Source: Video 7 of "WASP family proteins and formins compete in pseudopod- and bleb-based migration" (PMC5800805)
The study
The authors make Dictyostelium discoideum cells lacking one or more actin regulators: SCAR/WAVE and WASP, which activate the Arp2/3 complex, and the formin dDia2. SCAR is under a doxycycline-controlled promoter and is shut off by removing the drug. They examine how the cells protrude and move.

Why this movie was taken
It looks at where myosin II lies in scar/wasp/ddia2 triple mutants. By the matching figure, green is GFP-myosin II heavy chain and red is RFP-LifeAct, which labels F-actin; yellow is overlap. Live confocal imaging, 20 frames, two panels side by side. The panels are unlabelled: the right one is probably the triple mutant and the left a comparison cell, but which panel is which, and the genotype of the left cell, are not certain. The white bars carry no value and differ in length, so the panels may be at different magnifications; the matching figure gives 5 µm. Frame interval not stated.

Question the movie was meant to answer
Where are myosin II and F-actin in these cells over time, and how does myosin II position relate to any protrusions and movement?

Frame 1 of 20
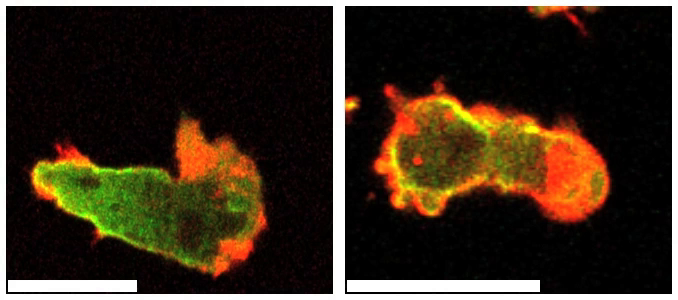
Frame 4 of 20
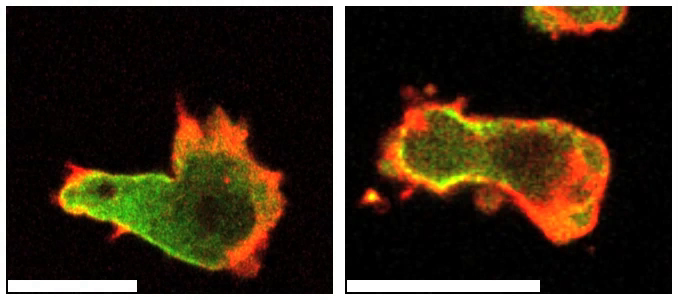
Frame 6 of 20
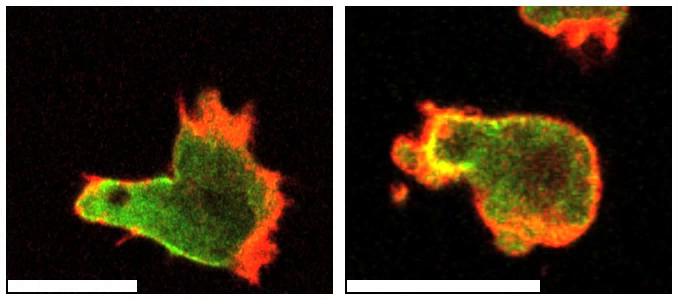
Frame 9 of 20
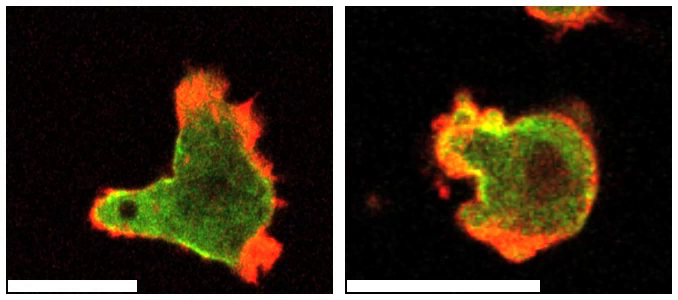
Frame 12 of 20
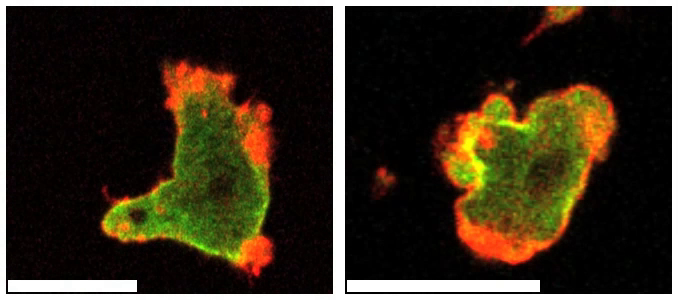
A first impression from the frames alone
A slab of dense F-actin with a sharp inner border fills each new front, then is cleared. Seen: LifeAct fills most of the first leading lobe with an abrupt, nearly straight inner edge and small cytoplasm pockets on its outer side. A similar dense block fills the shoulder lobe by frame 13 and breaks up by frame 15. This is much thicker than a bleb cortex. Established: SCAR and WASP are the main Arp2/3 activators at the plasma membrane, so a large actin block is unexpected if this is the triple mutant. Inference: it could be a ventral actin sheet or wave seen en face, an actin gel filling a stalled bleb, or assembly by other formins or residual Arp2/3 activity. Its recurrence suggests a repeatable step in making a front.

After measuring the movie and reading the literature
Dense actin blocks fill some mutant cell lobes
In one amoeba lacking three actin regulators, three lobes at its edge held sharply bounded blocks of dense filamentous actin, and in the one lobe where the order could be seen cleanly the lobe bulged first and filled with actin afterwards.

Limits first: this is one cell, one focal plane and a clipped red channel. No other movie shows this mutant, and nothing here tests what nucleates the actin.

Dictyostelium normally pushes its front out with branched actin switched on by SCAR and, as a backup, WASP. The source paper says that removing both, plus the formin dDia2, leaves cells that move by blebs (pressure-driven membrane bulges) and have lost pseudopods. The right cell is that triple mutant; the left is scar-/ddia2-; frames are 5 s apart.

The dense actin is real. In frames 1-3 the leading lobe holds 10-11 um2 of near-saturated LifeAct, with an inscribed disc 2.3-2.8 um across and an inner border about 0.4-0.5 um wide. A smaller block fills the shoulder lobe, peaking at frames 13-14 and nearly gone by 16. The first reader missed a third, in the lower lobe, which stays until that lobe is withdrawn at 16-17 and may continue from the first. So 3 of 3 early lobes hold a block, but only 1 of 3 disperses in place, and the last blebs are hollow, as in Fig. 8B. The rule 'each front, then cleared' fails.

Order is clean in 1 of 3 lobes. At the shoulder, hollow bulges come first (frames 10-11), actin second (12-14). The first lobe was full when filming began. In the lower lobe the bright share falls from 1.00 to 0.25 over frames 4-9, because actin was already there. In both testable lobes the inner border lies within about 0.2-0.4 um of an earlier cell edge, against 0.6-0.7 um for shifted outlines, but only for the best of three reference frames; several others do no better than chance.

I favour actin filling a lobe after a bleb has made it (about 50%), with the sharp face perhaps marking the old cortex. A thin sheet seen face-on is the main rival (30%). Overlapping bleb scars and residual SCAR are less likely; the blot shows SCAR strongly reduced in the population, not in this cell.

I found no mention or plot of the blocks in the paper. Known blebs start free of actin, regain a thin cortex and leave scars lasting seconds. The nearest match is coronin-null cells, whose rounded fronts are full of F-actin and were distinguished from blebs. What remains new is the genotype and the order seen in one lobe: a new case of a known kind. Unsaturated z-stacks of many cells with a membrane marker and an Arp2/3 reporter would decide it.

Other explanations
1. Ventral or dorsal actin sheet, or cortex seen face-on in a thin lobe (about 30%). For: one plane; GFP-myosin is not excluded from the block (G 75-89 in lobe 1 against 62-67 behind; red-to-green bleed not controlled); dense actin travels from lobe 1 to the lower lobe, as a wave might. Against: low-red pockets lie inside the block in the same plane; the shoulder block appears after its edge moves.
2. Collapsed, overlapping scars of several small blebs, or folded cortex (about 12%). For: pockets and arcs at frames 4 and 15; Fig. 8A has internal bright strands; clipping could merge arcs. Against: 2.3-2.8 um of unbroken clipped signal in lobe 1.
3. True pseudopod from residual SCAR or other Arp2/3 activity (about 8%). For: the left cell has similar filled pseudopods; triple-mutant pseudopod rate is 0.93/min, not zero. Against: SCAR strongly reduced, WASP and dDia2 absent by blot, which cannot clear this single cell; hollow bulges precede actin in 1 lobe.
4. Oblique cut of ordinary thin cortex, bleaching or splice: disfavoured by size, sharp border and frame checks.

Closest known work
PMC13064307 (opened), nearest: coronin-null Dictyostelium extend rounded protrusions from a broad hyaline front full of F-actin, explicitly distinguished from blebs. Same: rounded, F-actin-filled front lobes. Differs: turnover gene lost, SCAR/WASP not removed, a persistent zone. Left as new: blocks in a scar/wasp/ddia2 triple mutant cell, with bulge-then-fill order in one lobe.
PMC7007555 (opened): blebs start actin-free, rapidly regain a cortex, leave scars with half-life 4 s, 11-13 s under load. Same: delayed actin and remnants at the old edge. Differs: thin cortex and arcs.
PMC9037949 (opened): standard bleb cycle, old cortex disintegrates while a new one forms; no filled blebs in the passages read.
PMC5461030 (abstract only): actin-filled pseudopods found only in species with both WASP and SCAR.
PMC5800805 (source, opened): see above.

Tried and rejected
Single-threshold 'deep' actin area: contaminated by rear cortex after frame 15. Outer-edge width of lobe 1: returned no value. F-actin density: impossible, red clipped. Old-edge test for lobe 1: no earlier frames; for other outlines, several no better than shifted ones. Clean bleb-first order in the lower lobe: rejected, bright share falls rather than rises. Myosin exclusion as gel-versus-sheet test: undecided, channel bleed unknown. Replication: no other triple-mutant footage; the upper neighbour cell is mostly out of frame.

